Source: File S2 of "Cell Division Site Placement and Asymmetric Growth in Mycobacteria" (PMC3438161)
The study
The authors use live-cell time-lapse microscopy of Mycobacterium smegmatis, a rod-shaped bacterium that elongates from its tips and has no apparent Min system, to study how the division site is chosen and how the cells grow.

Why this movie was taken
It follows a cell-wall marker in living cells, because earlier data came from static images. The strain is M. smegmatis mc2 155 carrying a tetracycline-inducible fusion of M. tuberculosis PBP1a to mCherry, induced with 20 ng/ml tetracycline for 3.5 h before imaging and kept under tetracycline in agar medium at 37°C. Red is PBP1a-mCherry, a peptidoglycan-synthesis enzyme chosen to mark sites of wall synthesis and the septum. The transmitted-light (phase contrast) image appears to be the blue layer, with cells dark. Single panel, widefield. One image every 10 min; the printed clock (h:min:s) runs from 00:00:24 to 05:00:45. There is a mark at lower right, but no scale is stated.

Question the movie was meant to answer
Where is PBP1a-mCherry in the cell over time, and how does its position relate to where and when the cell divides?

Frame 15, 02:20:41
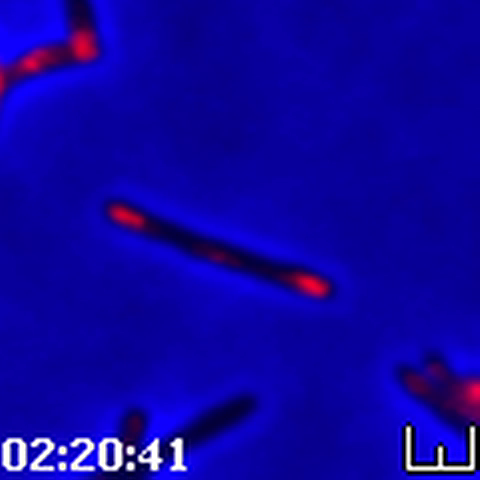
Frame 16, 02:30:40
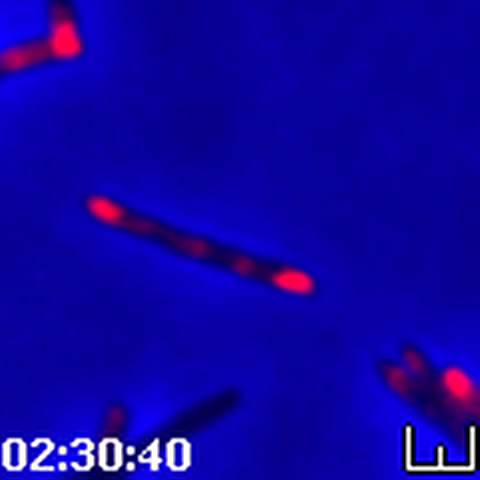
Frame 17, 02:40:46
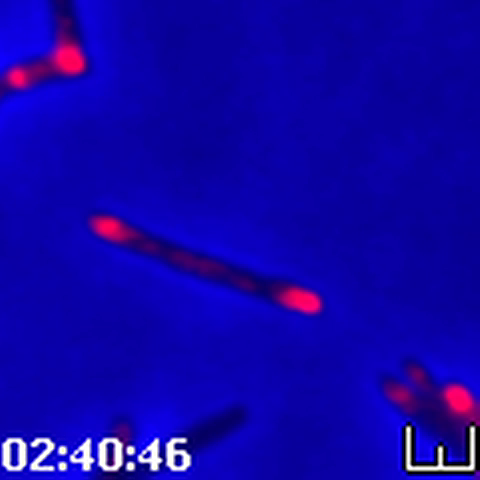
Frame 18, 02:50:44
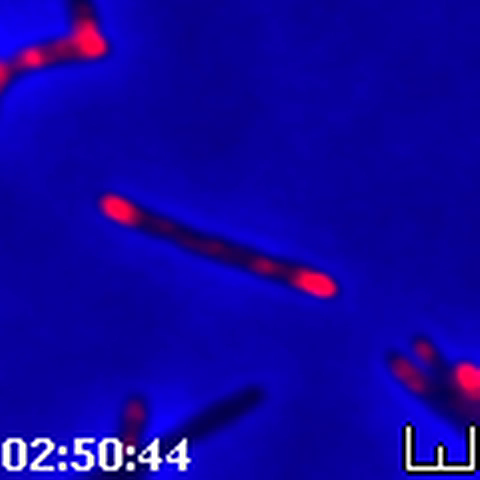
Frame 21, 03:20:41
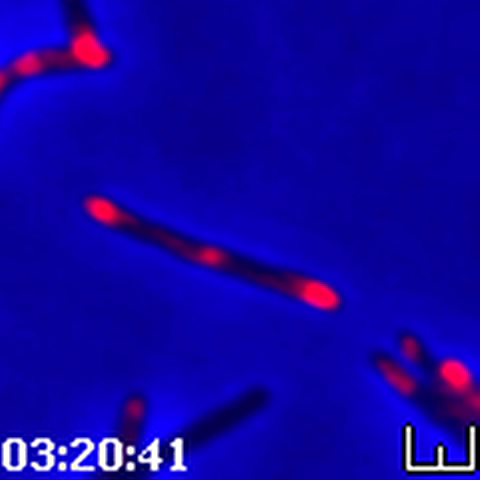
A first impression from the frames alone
The lasting PBP1a site keeps its place on the non-growing body and also stays at midcell. Frames: the body bends keep nearly the same spacing while the end segments lengthen about equally, and the midcell pool keeps its place relative to the bends. Inference: the site could be a fixed wall or membrane mark, or be continually re-centred by a signal from the poles or nucleoids. Equal growth of the two ends makes these indistinguishable here. This matters because the species has no apparent Min system.

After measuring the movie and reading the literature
Division mark mostly stays put as tips grow
In this one bacterium a spot of wall-building enzyme stayed at the same place on the bent, old part of the cell while both tips grew; the paper's own plot of 23 other cells already shows that such spots are usually not pulled back to the middle when the tips grow unequally.

The first reader saw that the lasting PBP1a site in this M. smegmatis cell keeps its place on the bent body and also stays at midcell, and argued that a fixed mark and continual re-centring cannot be told apart here. What cannot be tested comes first: there is no FtsZ, nucleoid or old-wall label, and this cell does not divide on film, so the mark's nature and cause are unknown.

The observation mostly holds, in one cell. Its shallow bends travel with it through field jumps. From frame 20 to 31 the pool drifts -0.7+/-1.4 px/h on the body, while to frame 28 the flanks grow 18.3 and 18.6 px/h. Three corrections: the bend spacing grows slightly; before frame 21 there are several weak peaks and not one pool; and in frames 29-31 the right tip touches a neighbour and seems to stall, so the pool sits up to 13 px off midcell. That tip was cut from its neighbour by hand.

The siblings help only in part. In S1 the pool shows no net drift on the body while its distance from midcell grows, but its fraction of cell length hardly changes, and its slope to the main bend reverses between halves. S1 therefore also fits a mark held at a constant off-centre fraction. In S3 the pool leaves midcell, fraction 0.499 to 0.449, which speaks against re-centring. Yet S3 also breaks strict fixity: after frame 18 the pool recedes about 20 px (0.6 um) from the main bend. Lengthening of the wall between accounts for more than half; the rest may be sliding or landmark error. S4 could not be registered. Clean fixity is thus 1 of 3 testable cells.

The stronger evidence is the paper's own Fig 3C. Reading its bars by eye, the absolute offset is larger at division in 18 of 23 cells, the fraction shifts by more than 0.03 in 20 of 23, and 12 of 23 end on the opposite side of the middle; 9 of 23 end relatively more central. That pattern fits neither steady re-centring nor a constant fraction. The text attributes unequal daughters to unequal tip growth after the site is chosen.

Verdict: most likely a division site chosen near midcell and then roughly left in place while the tips grow, central here because growth was equal. The source paper already carries this conclusion; later work uses the same kind of wall landmarks and, by a review, places division at inherited troughs. What is left is a small, noisy wall-landmark measurement in three cells.

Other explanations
1. Continual re-centring after placement. For: S2 to frame 28 fits it; 9 of 23 Fig 3C cells end relatively more central, and the shorter side grew more in 15 of 23 by my reading (paper: faster in 78%). Against: S3 moves away from the centre, absolute offset grows in 18 of 23, and 12 of 23 overshoot to the other side. About 5% as a general rule. A centring cue at placement is not excluded.
2. Mark held at a constant fraction of length. For: S1. Against: S3, and 20 of 23 Fig 3C cells. About 5%.
3. Slow sliding on the wall. For: S3 frames 18-29, residual about -5 px/h against the nearest landmarks. Against: S2, S3 frames 6-17 (-1.2+/-2.2 px/h to the bend), and neighbouring S3 landmark gaps change inconsistently (-60/-35 widens, -130/-90 narrows), so landmark error is possible. About 10%.
4. Bends are poor fiducials (grid, midline or red-mask artefact). For: spans lengthen 3.8-6.3 px/h in all three cells. Against: they travel with the cell; S3 gives the same slope with red left out of the mask; published use of bends as low-precision fiducials. About 5%.

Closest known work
Nearest, opened: PMC3438161 (source). Same movie, site near midcell, then unequal pole growth. Left as new: only the position of the spot relative to wall bends, in 3 cells.
PMC5871693 (review, opened at passages): Eskandarian 2017 as summarised there - inherited surface wave troughs, division at the centremost trough, chromosome influence. Same fixed-mark idea; the 2017 paper itself was not opened.
PMC6978421 (opened at passages): immobile surface structures outside the polar zones and bends as low-precision fiducials. Same method, no PBP1a.
PMC6007833 (opened at passages): ParA/ParB; role of the ParA gradient in septum positioning called unclear.
PMC10482377 (opened at passages): candidate mycobacterial MinD homologues, qualifying the "no Min" premise.

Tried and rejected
S4: registration on its one broad bend failed (r = -0.93 between pool position and shift), so its apparent -8 px/h slide was discarded. First landmark run had bend signs reversed and crashed; replaced by a check. Automatic masks merged with a neighbour in S2 frames 30-31 and gave false lengths in 29-31; replaced with a hand-placed cut. A check returned no output; its test was rerun in a check. S1 was first taken as evidence against any scaling mark; the fraction test withdrew that. Fig 3C numbers are my by-eye readings of bar edges, not the authors' data.

